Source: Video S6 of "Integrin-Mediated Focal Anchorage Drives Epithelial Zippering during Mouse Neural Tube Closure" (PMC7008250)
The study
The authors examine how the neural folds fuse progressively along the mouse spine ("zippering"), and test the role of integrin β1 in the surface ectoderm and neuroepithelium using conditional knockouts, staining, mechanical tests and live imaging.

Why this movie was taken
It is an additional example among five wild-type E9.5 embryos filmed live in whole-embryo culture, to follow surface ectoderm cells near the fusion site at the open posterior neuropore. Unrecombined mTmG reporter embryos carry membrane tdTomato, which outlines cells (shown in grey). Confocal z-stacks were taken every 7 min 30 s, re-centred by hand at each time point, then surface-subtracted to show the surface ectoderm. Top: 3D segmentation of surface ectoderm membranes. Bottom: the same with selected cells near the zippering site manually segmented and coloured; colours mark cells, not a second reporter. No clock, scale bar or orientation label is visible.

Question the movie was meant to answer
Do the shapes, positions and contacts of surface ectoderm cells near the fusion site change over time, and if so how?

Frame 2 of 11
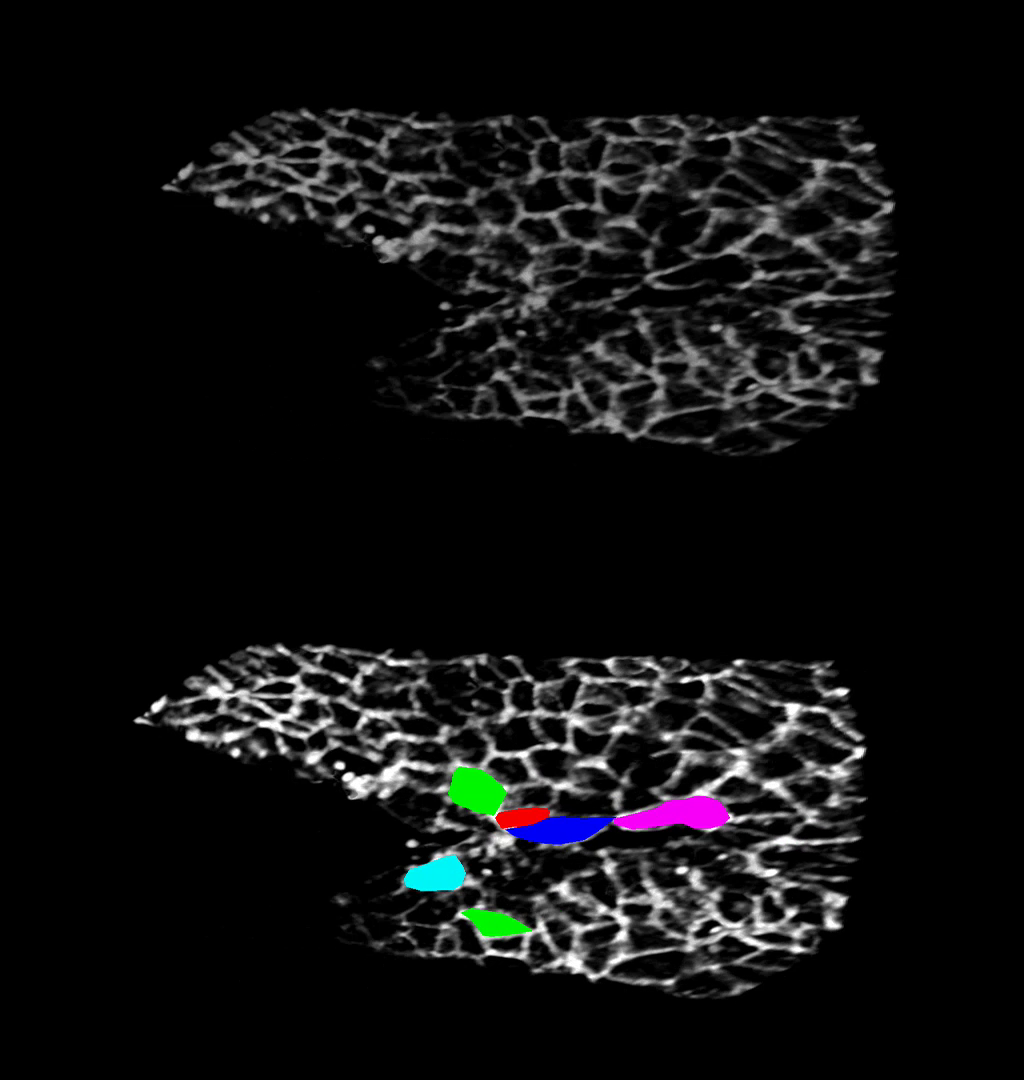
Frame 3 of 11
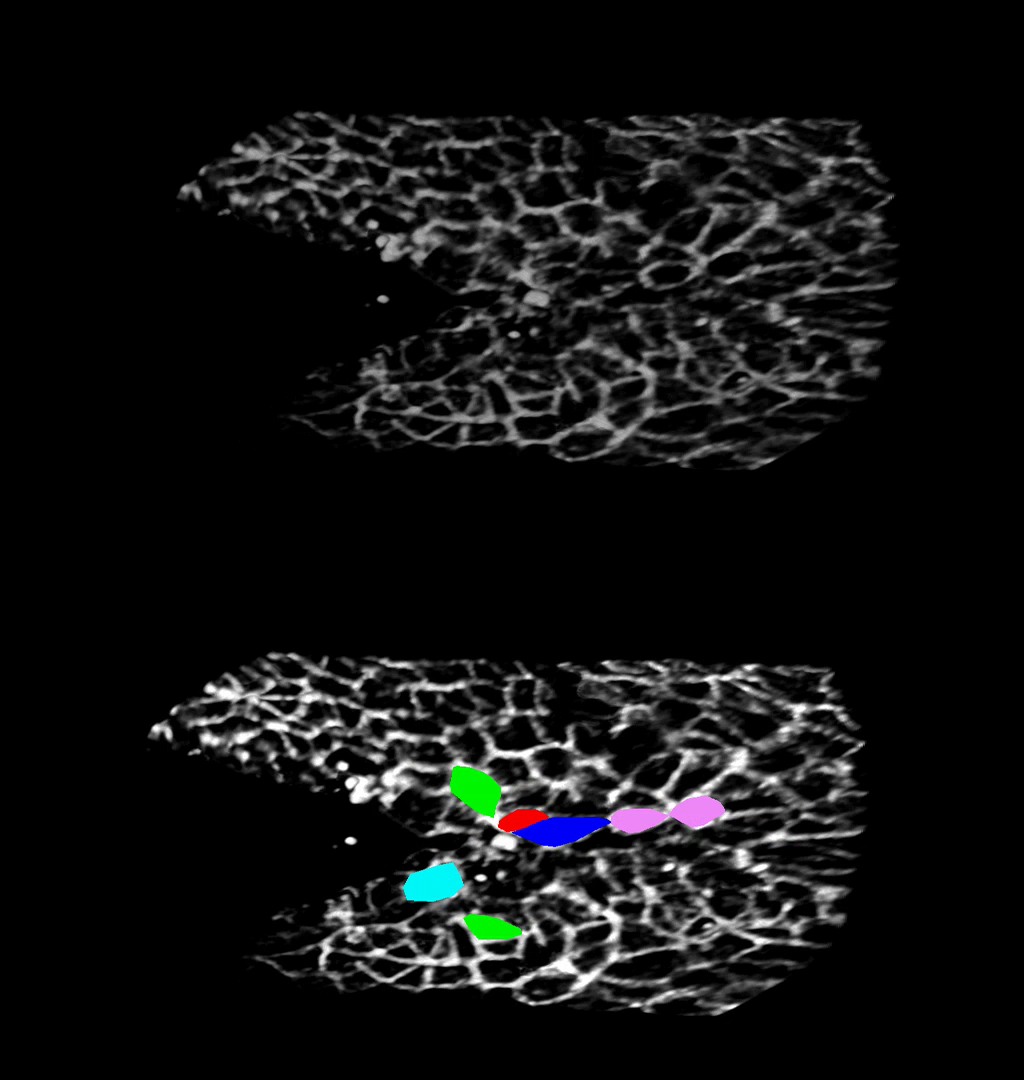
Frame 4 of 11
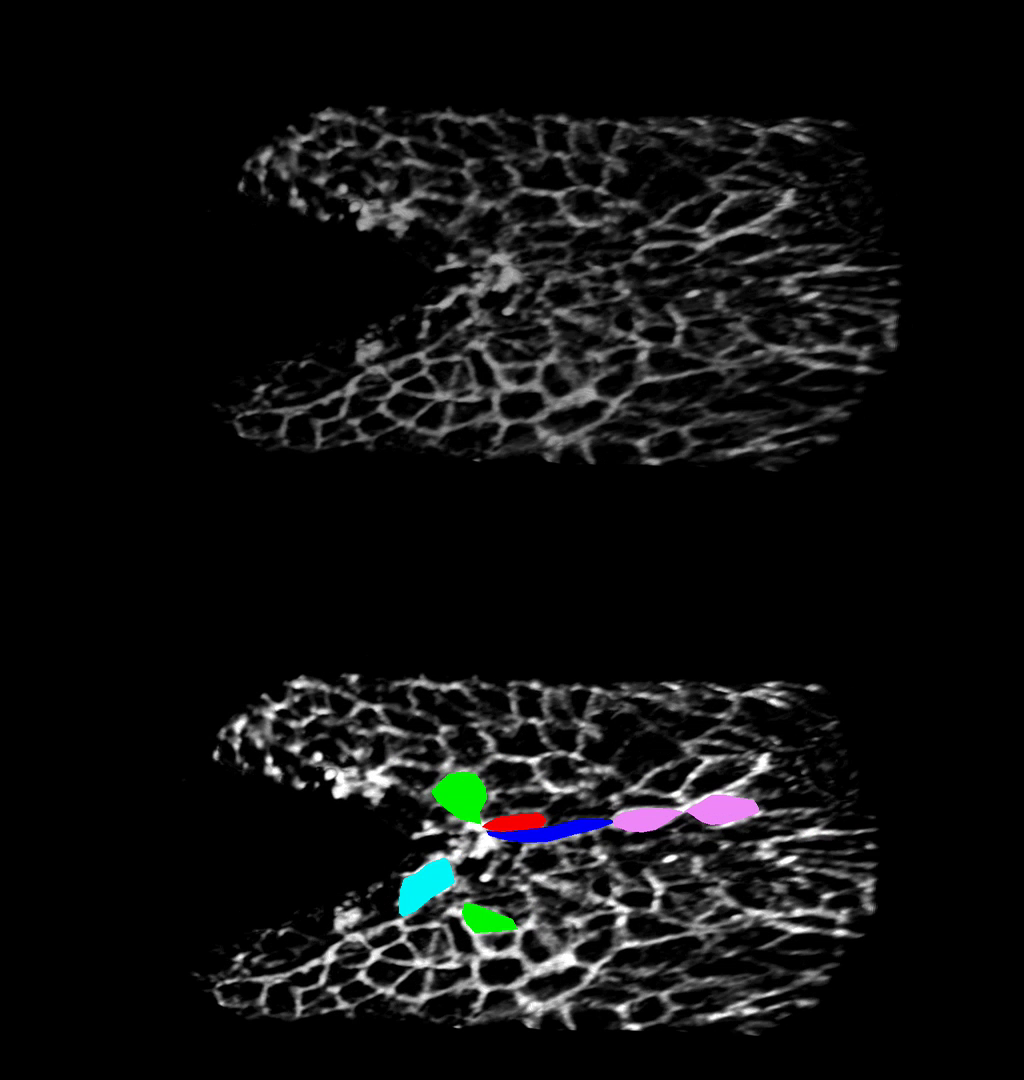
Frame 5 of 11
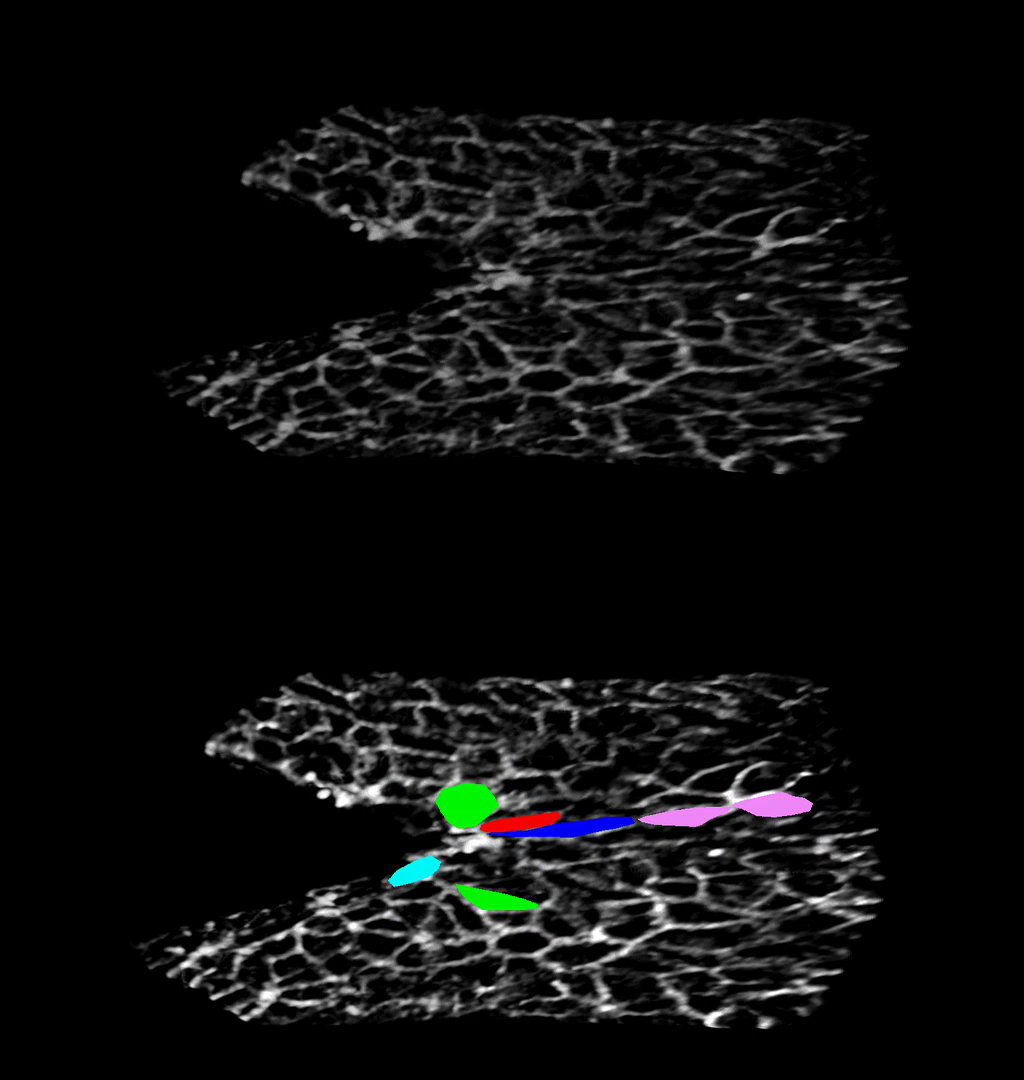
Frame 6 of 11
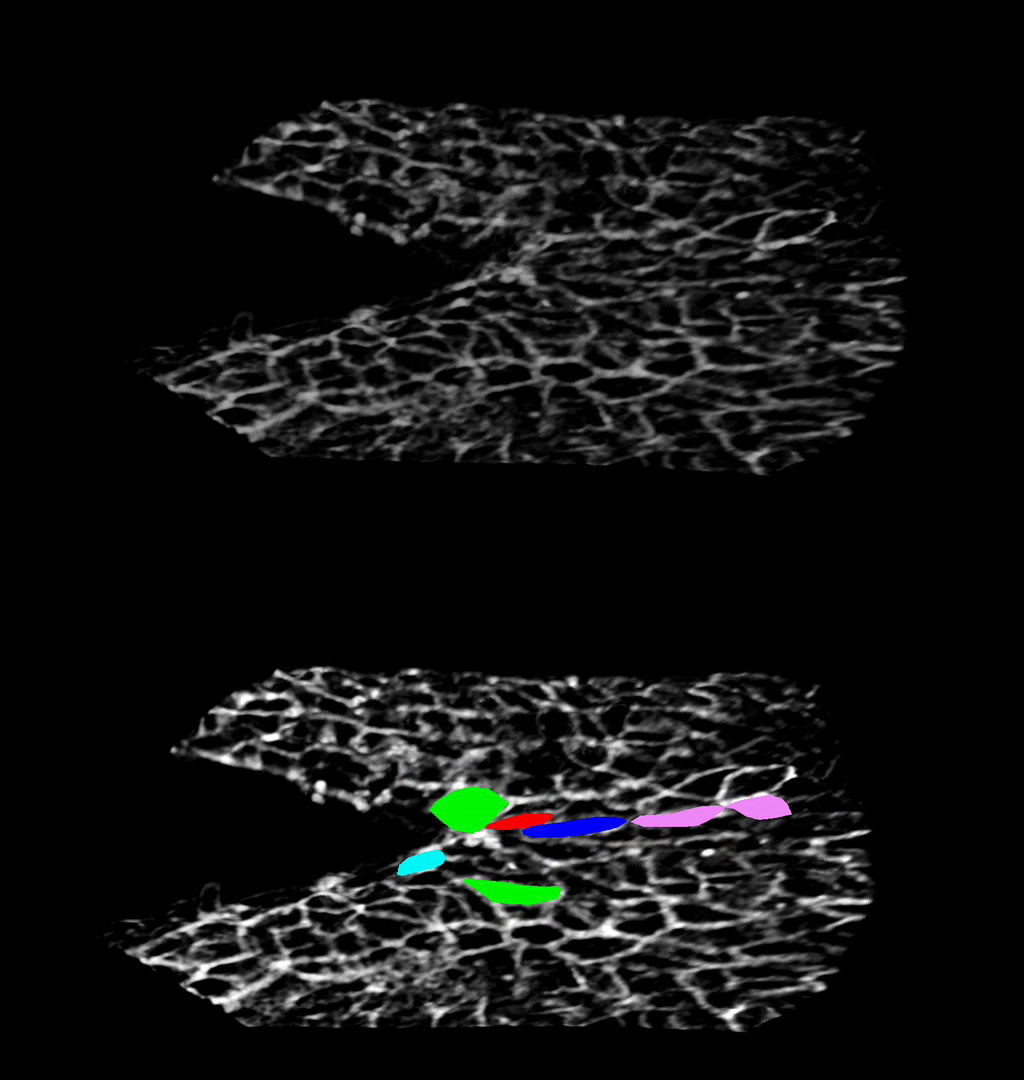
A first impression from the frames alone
A midline surface ectoderm cell divides along the body axis, and the daughter pair then outgrows the mother's length. Seen: the mother gains a waist in frame 2 and is two cells in frame 3, joined end to end by a narrow contact. In frame 3 the pair spans slightly less than the mother did in frame 1. By frames 5-10 it spans roughly a third more, while staying one cell wide and in the same row. Established: spindles often follow the long axis of stretched cells. Inference: axis-aligned division followed by respreading could lengthen the midline row without widening it, or could relax tension just behind the fork. The pair lengthens partly when the whole sheet lengthens, so only the excess would be cell-autonomous.

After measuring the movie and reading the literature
A midline skin cell divides lengthwise during zippering
In one mouse embryo, one stretched surface cell just behind the closing neural tube divides along the head-to-tail axis, and its two daughters end up longer and thinner than the mother, partly because the whole sheet lengthens and narrows and without covering more area.

First the limits: this is one division in one embryo. None of four other live movies shows a clear one. Division-angle statistics and any test of tension or zippering could not be run.

As the mouse spinal neural tube zips shut, surface cells that have passed the fusion point lie along the midline, stretched head to tail. Here one of them divides along that axis. In the unpainted membranes it is one outline in frames 1 and 2 and two small rounded cells with a bright new junction in frame 3. The mother's long axis and the pair's axis lie within about 8 degrees of horizontal. Neighbouring membranes are sharp before the split, so a late annotation is unlikely.

The daughters then lengthen. The pair spans 0.85 of the frame 1 mother at frame 3 and 1.18-1.38 in frames 5-11. I registered the surrounding membranes with the pair masked out; a synthetic 1.2-fold stretch was recovered. The sheet follows the same course, about 0.85 at frame 3 and 1.08-1.24 at frame 11, while narrowing to about 0.7. From frame 3, most of the rise is shared (1.56 against 1.33). Relative to the frame 1 mother, the sheet explains only about 30-80%. The pair stays above the sheet in all five windows of a check at frames 5-11, by 6-21% at frame 11 and 9-29% at frame 10. Of five undivided marked cells, one lengthened as much (about 1.29) and four did not (0.86-1.10). These results speak against a purely shared stretch, although the windows overlap, the pair jitters by 5%, and tracking is weakest at frames 4-5.

"Outgrows" still misleads: projected area falls from 3103 to about 2000-2700 px, so the cells become longer and thinner. Rounding for mitosis followed by re-spreading would explain this, but that cause is inferred, and the frame 1 mother may already have been shortened.

The source paper counts mitoses (Fig. 5D-E) and shows cells elongating after leaving the fusion point (Fig. 7H). The passages I read do not mention this division, though the colour change suggests the authors saw it. Fig. S5G was unavailable. The nearest paper, PMC5897727, reports preferential rostrocaudal and mediolateral divisions in this tissue in fixed embryos, replicating Sausedo 1997. What is left as new is one live example with daughters followed for about an hour: a new case of a known kind.

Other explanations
(1) Two pre-existing cells split late by the annotator. For: hand segmentation; membranes can vanish with focus. Against: the junction is bright from frame 3, neighbouring membranes are sharp in frames 1-2 where it is absent, and daughters are compact when first seen. About 0.06.
(2) All lengthening is shared sheet stretch, view tilt or embryo bending. For: same time course; lower window stretch 1.24; one undivided cell lengthens about 1.29; manual re-centring and changing view. Against: pair above sheet in every window; 4 of 5 undivided marked cells lengthen less. About 0.25.
(3) Cell-autonomous outgrowth that drives midline lengthening or relaxes tension. For: the excess, 6-29% at f10-11. Against: no area gain; one event; no force, mitosis-block or zippering measurement. About 0.1.
(4) Identity or outline error between frames 4 and 5, where registration is poorest (correlation 0.63) and the rostral daughter mask crosses a bright neighbouring membrane in frames 5-6. Against: the junction below the left tip of the bright oval neighbour can be followed through. About 0.1; affects the length claim, not the division.

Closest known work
Nearest: PMC5897727 (Vangl2, opened): surface ectoderm divisions rostral to the zippering point are preferentially rostrocaudal and mediolateral (101 divisions, 11 embryos; again 124 control divisions, 14 embryos), replicating Sausedo 1997 (not opened); midline cell long axes are rostrocaudal; Vangl2 loss reduces cell-body orientation but not division orientation. Same: tissue, about the same stage, rostrocaudal divisions. Differs: fixed embryos, no daughter follow-up. Left as new: one live rostrocaudal division in the midline row with its daughters' length and area followed.
PMC10618430 (opened): rostrocaudal midline elongation and tension anisotropy; no division result in the passages returned.
PMC13754217 (opened): cell behaviours in mouse spinal zippering; mitotic index unchanged by CFL1 loss; no oriented division in the passages returned.
PMC8126771 (opened) and PMC6554357 (opened): hindbrain closure; Grhl2 mechanics; no matching division result in the passages returned.
PMC4872764 and PMC11165716 (abstracts only): elongated mitotic cells divide along their long axis; stress can orient division.

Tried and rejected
Not run: division angle against cell axis across many divisions (only one event found); mitosis block, histone reporter and tension tests (not possible from movies); 3D surface length (raw stacks not available); segmentation of the unpainted cells touching the pair. Done: repeated-frame check, 11 distinct hashes, with dimming from 13.5 to 7.1. Late annotation rejected as the source of the division. Six registration windows plus a synthetic control: neither a one-third cell-autonomous gain nor a purely shared stretch survives. Undivided marked cells: 1 of 5 lengthened as much as the pair. My first draft said the lengthening was mostly shared; that holds from frame 3, not relative to the frame 1 mother, and was narrowed.

